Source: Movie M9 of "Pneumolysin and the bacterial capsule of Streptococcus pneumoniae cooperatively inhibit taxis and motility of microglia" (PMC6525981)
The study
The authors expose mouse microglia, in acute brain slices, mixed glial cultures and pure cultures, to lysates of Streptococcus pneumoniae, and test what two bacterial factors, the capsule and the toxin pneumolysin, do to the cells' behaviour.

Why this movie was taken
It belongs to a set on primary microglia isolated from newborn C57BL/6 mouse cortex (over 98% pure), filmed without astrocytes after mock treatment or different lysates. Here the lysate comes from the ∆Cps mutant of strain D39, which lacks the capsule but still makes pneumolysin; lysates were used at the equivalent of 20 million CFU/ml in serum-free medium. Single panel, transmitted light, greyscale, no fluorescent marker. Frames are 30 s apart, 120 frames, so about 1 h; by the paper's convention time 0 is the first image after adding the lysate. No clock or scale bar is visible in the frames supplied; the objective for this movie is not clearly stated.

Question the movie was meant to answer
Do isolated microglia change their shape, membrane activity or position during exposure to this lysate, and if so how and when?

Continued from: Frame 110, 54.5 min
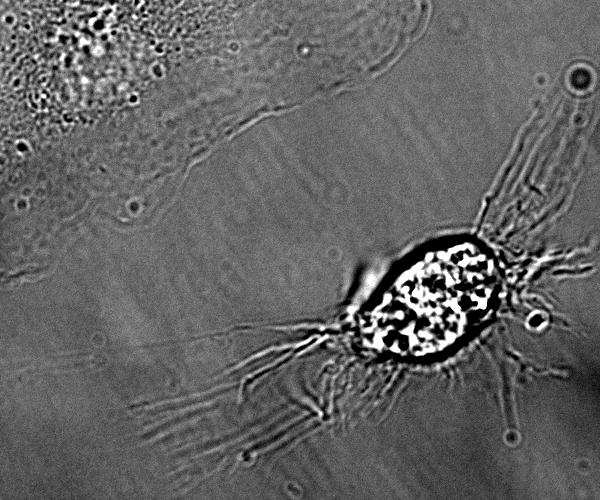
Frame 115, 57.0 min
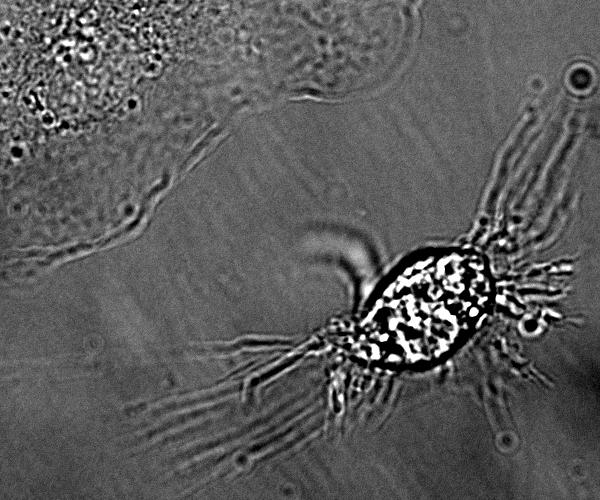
The microglia stays contracted while one of its remaining attachments gives way. The V-shaped fibre beneath the body holds until about 56.0 min, then collapses by 56.5 min into a refractile loop closer to the cell, as if its anchor released and tension reeled it in. The longest left fibre loses its faint far stretch as the neighbouring fibres also blur, so focus may explain this and detachment is not shown. Fibres at the right pole become thicker and knotted near the body, fitting slack membrane being gathered up.

The blurred left protrusion reappears as a curved process by 55.5 min, lengthens in view by 56.0 min and persists. It probably stood upright and then bent over, although rapid new outgrowth is possible.

The neighbour refolds its thin margin into a thick rim, while one lobe spreads locally. The particle on its lamella keeps moving inward, faster than before, until 56.5 min, when it reaches the granular region. It is then no longer distinct, consistent with surface flow or uptake; neither is proven. Neither cell lyses.

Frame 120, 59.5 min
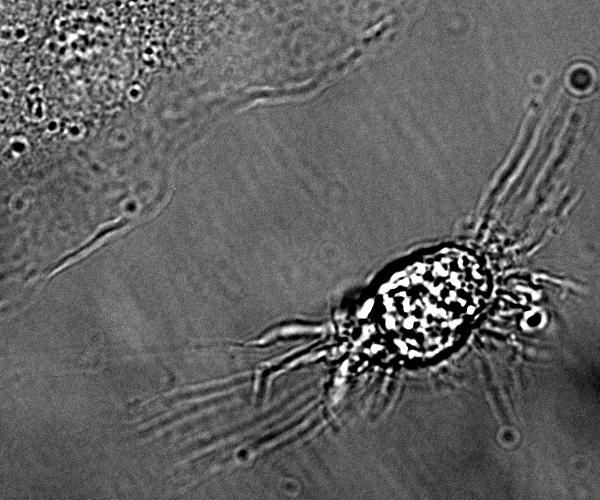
The contracted microglia is still moving its membrane, and its left pole loosens slightly. The curved process straightens and drops by 58.0 min. By 59.0 min a thickening finger lies among the left fibres, so it probably folded down onto the glass, though cytoplasm refilling a fibre could look similar. Granules spread past the dark rim here, suggesting a small local release of cortical tension. The longest left fibre's faint far stretch can be traced again, so it is probably still anchored. On the right, a knobbed strand bends by 59.0 min and is no longer distinct at 59.5 min, as a free-ended fibre would.

The neighbour's upper lobe folds and withdraws while its lower margin thins, advances and refolds, so ruffling continues locally.

Over the hour, one microglia contracts into an anchored oval about a third of its starting visible length, while its neighbour stays spread and shifts its nuclear region forward behind its advancing lower margin. Neither lyses, and no particle capture is established. Mock-treated cells in the companion movie stay spread for the same hour, but so few cells leave the lysate's role open.

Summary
Microglia balance actin-driven protrusion against actomyosin contraction and adhesion. Here the two cells settle that balance differently. The central microglia starts spread, with two arms ending in probable ruffles (0.0 min). Both ends already move inward within the first 2.5 min and retract without a clear pause to about 12.5 min, while transient bulges and a small fan form and subside along its flanks. From 16.0 min its outline smooths. Its right end frays and empties by 39.0 min; its left foot shortens until about 48.0 min. Granular cytoplasm collects into a dark-rimmed oval about a third of the starting visible length, while fibres, probably retraction fibres, remain attached where the arms had spread. Some bend, recoil or swing, suggesting that individual anchors release. Late on, contraction slows and the left pole loosens slightly (58.5–59.5 min). The body hardly translocates. The neighbour stays spread, repeatedly folding and extending its margin. Its lower side makes little advance until about 16 min, then advances, and its nuclear region follows. Sustained contraction of the central cell against lingering adhesions is my inferred mechanism; myosin, actin and adhesions were not labelled. Adhesion loss could also come first: in HeLa cells, partial detachment triggers ROCK-dependent rounding that leaves retraction fibres (PMC10165398).

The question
The movie answers partly. Shape changes strongly in one microglia: it is elongated at 0.0 min, already shortening by 2.5 min, mostly gathered at 35.5 min and oval by about 50 min. Membrane activity continues in both cells, but shifts in the central one from ruffles and bulges to retracting and swinging fibres. Position changes little: the central cell's ends come in around a nearly fixed body, while the neighbour creeps forward, its nuclear region moving roughly a sixth of the rounded cell's length. Neither visibly lyses, although sublytic pore damage cannot be excluded. In the companion movies (mock, ∆PLY∆Cps, ∆PLY and D39) I found no cell in view that ended as a fibre-tethered oval; mock cells stayed spread and ruffled. With one movie per condition and two cells here, only one of which rounded, this cannot show that the lysate or its pneumolysin caused the contraction.

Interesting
First, neighbouring cells diverge: one contracts while the other ruffles and advances (35.5, 59.5 min). The difference is clear, its cause unknown; prior state, adhesion or pneumolysin binding could differ. In neuroblastoma cells pneumolysin activates RhoA and Rac1, and sublytic toxin makes astrocytes retract within 30 min through actin (PMC3210454). Compare many cells under mock, ∆Cps and pneumolysin-deficient lysates, with Rho/Rac reporters and a ROCK inhibitor.

Second, a round compartment near the left arm's base is followed from 32.5 to 42.0 min, briefly hidden at times, with larger ones at 54.5 min. A persistent vacuole is likely; a macropinosome or swollen endolysosome is possible. Pneumolysin enhances endocytosis in microglia (PMC9418233), but large vacuoles also appear in the ∆PLY∆Cps movie, so the toxin is not required for them. Fluorescent dextran, LAMP1 labelling and confocal stacks would test this.

Third, the cells treat particles differently. Strands reach one beside the central cell and the neighbour's lamella passes another, yet both stay fixed to the glass. A third is carried inward over the neighbour's lamella from about 50.0 to 56.5 min, fitting retrograde surface flow; uptake is unproven. Labelled beads with inside–outside staining, plus membrane and integrin reporters, would distinguish transport from capture.

